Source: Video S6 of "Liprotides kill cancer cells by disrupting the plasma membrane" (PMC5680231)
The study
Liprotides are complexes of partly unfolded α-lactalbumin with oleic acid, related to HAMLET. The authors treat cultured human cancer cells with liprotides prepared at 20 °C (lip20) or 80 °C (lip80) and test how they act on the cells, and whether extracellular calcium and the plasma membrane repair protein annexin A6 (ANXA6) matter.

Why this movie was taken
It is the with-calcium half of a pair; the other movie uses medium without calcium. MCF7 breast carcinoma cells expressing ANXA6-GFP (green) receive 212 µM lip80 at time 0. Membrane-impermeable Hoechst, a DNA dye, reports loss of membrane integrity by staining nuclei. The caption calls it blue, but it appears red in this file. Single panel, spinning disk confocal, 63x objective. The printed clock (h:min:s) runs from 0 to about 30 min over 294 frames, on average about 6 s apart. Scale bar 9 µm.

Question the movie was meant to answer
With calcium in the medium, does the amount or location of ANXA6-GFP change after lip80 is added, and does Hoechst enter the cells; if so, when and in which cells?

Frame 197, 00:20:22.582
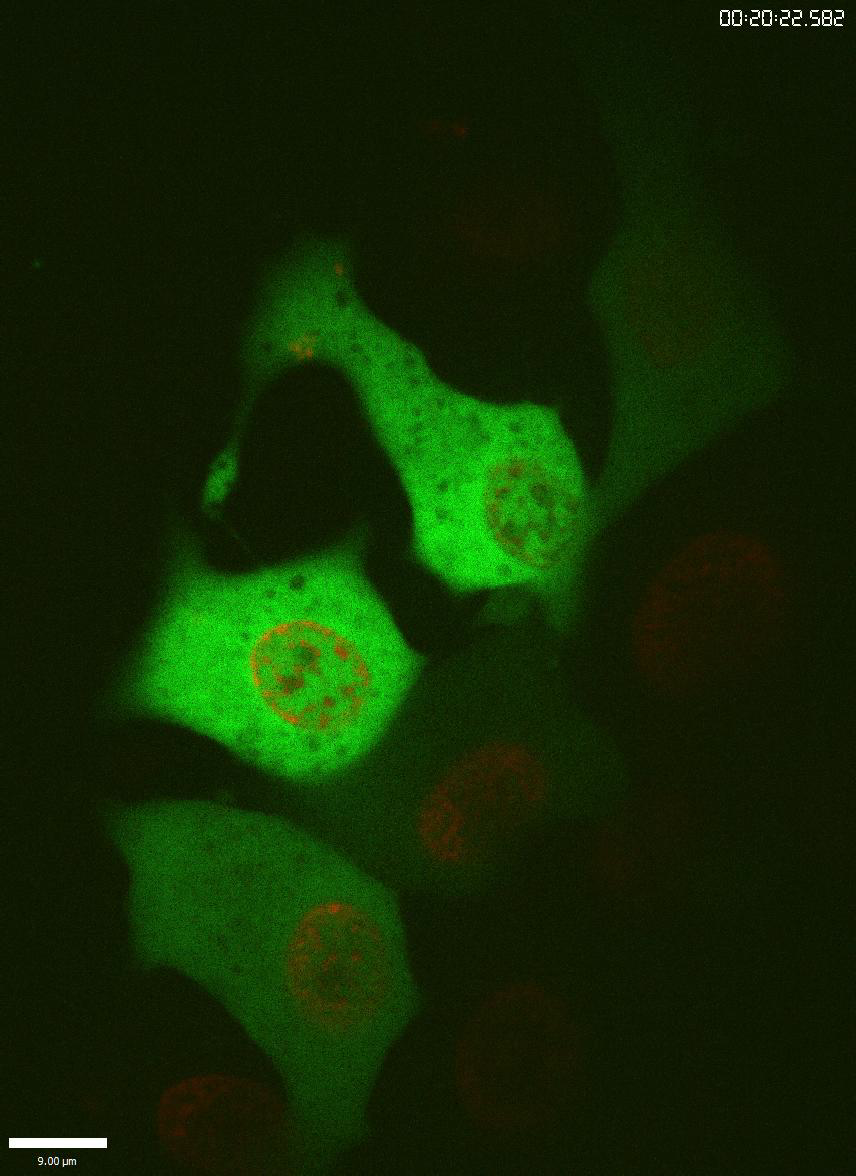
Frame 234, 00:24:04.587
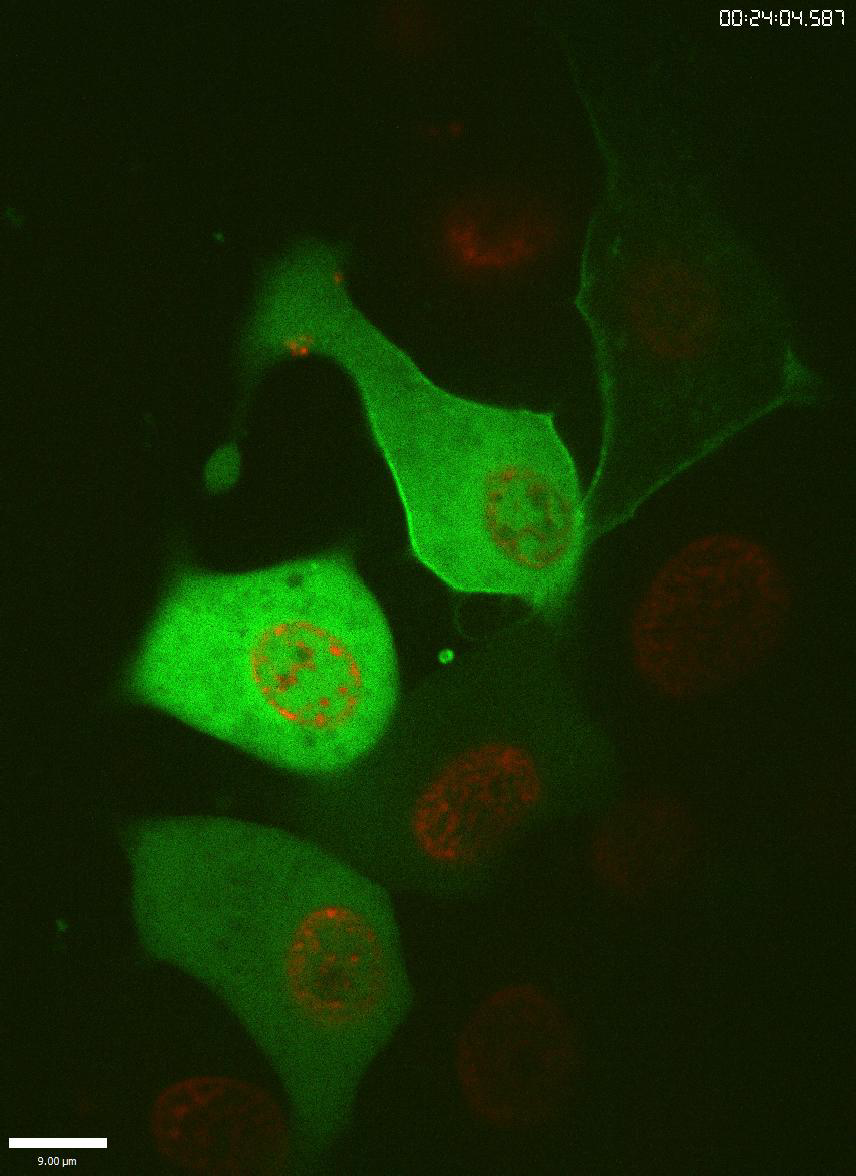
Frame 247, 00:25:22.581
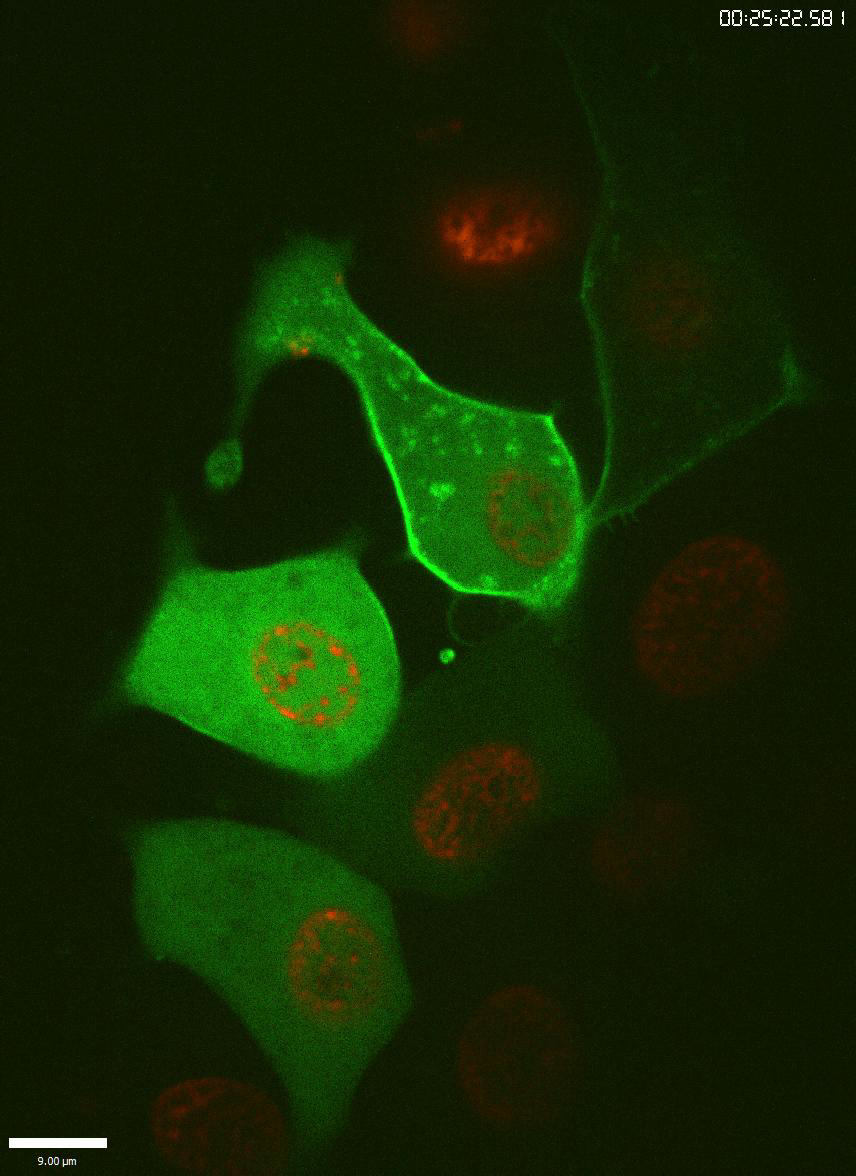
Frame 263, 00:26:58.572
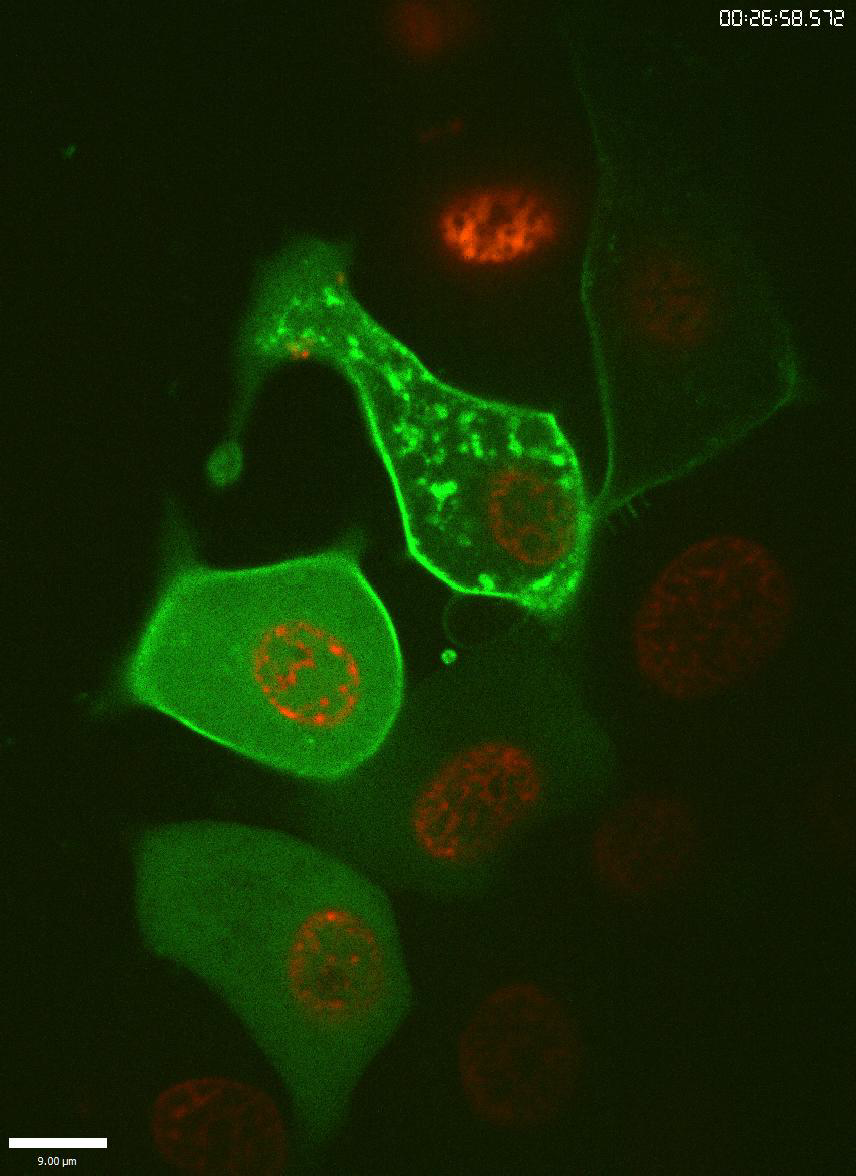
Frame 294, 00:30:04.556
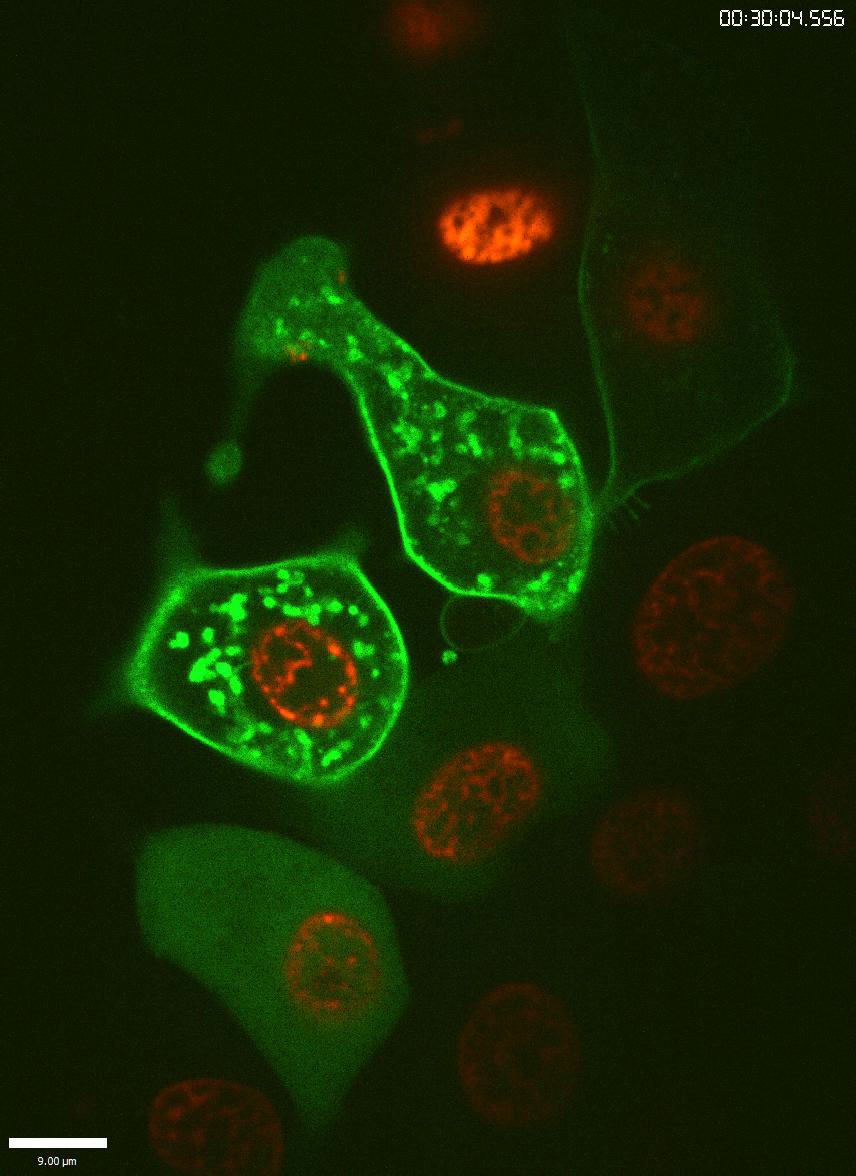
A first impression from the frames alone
An ANXA6-excluding vacuole appears to turn into an ANXA6-bright body at the same place. Seen: a distinct dark vacuole sits above the nucleus through about 25:22, loses contrast by about 25:52, and a bright cluster appears at nearly the same place by 28:22 and strengthens. In the upper cell many dark vacuoles seen at 23:22 are gone when the rim appears at 24:04, before bright bodies emerge, some partly outlining dark centres. Inference: ANXA6 coats vacuole membranes, first cancelling their dark contrast and then exceeding the cytosol. If so, the late bodies are the vacuoles that lip80 swelled earlier, which the notes left open. Calcium-driven exocytosis of some vacuoles could also explain part of the loss.

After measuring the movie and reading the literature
Dark vacuoles become bright annexin bodies before death
In two liprotide-treated breast cancer cells with calcium present, 28 of 37 dark vacuoles that had excluded the repair protein annexin A6 became bright with it at the same spots, minutes after the outer membrane lit up; in three cells without calcium the protein leaked away and none of the dark spots brightened.

What cannot be settled comes first: the movie has no organelle marker, luminal dye or untreated cell, and a third cell that formed a rim gave no usable match. The claim below covers two cells in one movie.

As lip80-treated cells fail in calcium medium, ANXA6-GFP leaves the cytosol, lights the cell rim and then forms bright bodies inside. Are those bodies the dark vacuoles seen earlier? In these two cells, for most vacuoles, yes.

The focal vacuole is a dark disc about 1.4 µm wide. Its signal relative to nearby cytosol climbs from 0.60 at frame 240 through 0.97 at 260 to 1.59 at 290, with no pause at equality, and the body lies within about 0.5 µm. This is not mere dimming of the cytosol: the core rises from 84 to 140 where dilution predicts about 53. Chromatin-dark patches reach only 0.81 by frame 272, though this control fails after frame 280.

Of 37 vacuoles chosen beforehand, 28 end bright (15 of 21; 13 of 16). Sites displaced a short way give about 8 and 6, never as many in 300 draws (p=0.003 each). Correlation of early darkness with later brightness flips sign in both cells. Against this, 7 of 37 stay dark, roughly half of bright peaks have no visible dark precursor, and in the upper cell a distant shift matched or beat zero shift at two intermediate times.

In calcium-free movie S7, 77 dark spots in three cells fade only to 0.93-1.01 as the cells empty; none brightens. Rapid leakage could also hide a response, so calcium dependence of the internal step leans on one movie and on known annexin chemistry.

The first reader's interpretation needs trimming. Loss of dark contrast is not coating: it also happens in S7 and in the rimless lower cell (0.81 to 0.98). A membrane coat is inferred, not seen; the focal body is smaller than the hole and looks filled, though a shrunken shell with strong blur would fit. The vacuole appeared after lip80 addition, from about frame 70-80, but causation is untested. It could be endolysosome, lipid droplet or mitochondrion.

The paper's Figure 5c pictures dark spots at 15 min and bright bodies at 30 min, yet its text describes only plasma membrane translocation. Ionomycin is already known to drive ANXA6 to plasma membrane and internal vesicles (PMC10241516). What remains new is the same-place conversion during liprotide killing. Preloaded dextran with a LAMP1 marker would test identity and leakiness.

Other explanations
1. Vacuole lost and an unrelated body arrives. Against: continuous crossing, positional match above local null. Possible for the 7 of 37 that stay dark and for bodies without a dark precursor. About 0.1 for the typical body.
2. Cytosol depletion, drift or focus. Against: dilution predicts the opposite change in core signal; drift 2.5 px or less. In S7, emptying alone brings ratios to 1.0 but never above 1.1 (0 of 77). Explains some early fading; about 0.03 as whole cause.
3. ANXA6 enters leaky vacuoles (luminal binding). For: filled look. Against: blur, folds or inner vesicles look alike; no luminal marker. About 0.2.
4. The dark spots are lipid droplets (oleate is supplied) or swollen mitochondria, not endolysosomes. Untestable here; about 0.3 on identity, without affecting the same-place result.
5. ANXA6-GFP aggregates gathering among crowded vacuoles. Against: local null with sites 14-30 px away. About 0.08.
6. S7 lacks bodies because protein leaks out too fast, not because Ca is missing. Cannot be separated; Ca dependence of the internal step rests on one movie plus known annexin chemistry.

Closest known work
NEAREST: PMC10241516 (opened). In U-2 OS cells ionomycin sends full-length ANXA6 to the plasma membrane and intracellular vesicles, some CD63-positive; its C-terminal half goes to internal membranes, its N-terminal half to the periphery. Same: Ca-driven ANXA6 on both membranes. Differs: ionophore, 10 min endpoint images, no tracking of dark vacuoles in what I read. Left as new: same-place conversion of vacuoles that appeared during liprotide treatment, and the rim-then-vacuole order, in two cells.
PMC5983649 (opened, passages): review; AnxA6 on late endosomes, partly cholesterol-dependent.
PMC10860759 (abstract opening only): annexin A7 in lysosome repair.
PMC7565960 (abstract opening only): injury Ca puts AnxA2 on dysferlin vesicles.
PMC3544845 (abstract opening only): AnxA6 and mitochondria; relevant to rival 4.
PMC5680231 (source paper, opened).

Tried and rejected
Drift or focus as cause. Pure cytosol dilution. Chance overlap: shifted maps, random sites, local displaced sites. Vanish-and-replace with a gap. Contrast loss as evidence of coating: rejected, since it also occurs in the rimless cell and in S7. Resolving a ring around the focal vacuole: failed. Extending the result to the third rim-forming cell: failed, too few vacuoles and too much movement. S3 as a GFP-only control: too low magnification. Literature searches for HAMLET vacuoles, ANXA6 on lipid droplets and annexins on swollen vacuoles gave no direct match; a word search of open papers, so absence is weak evidence.

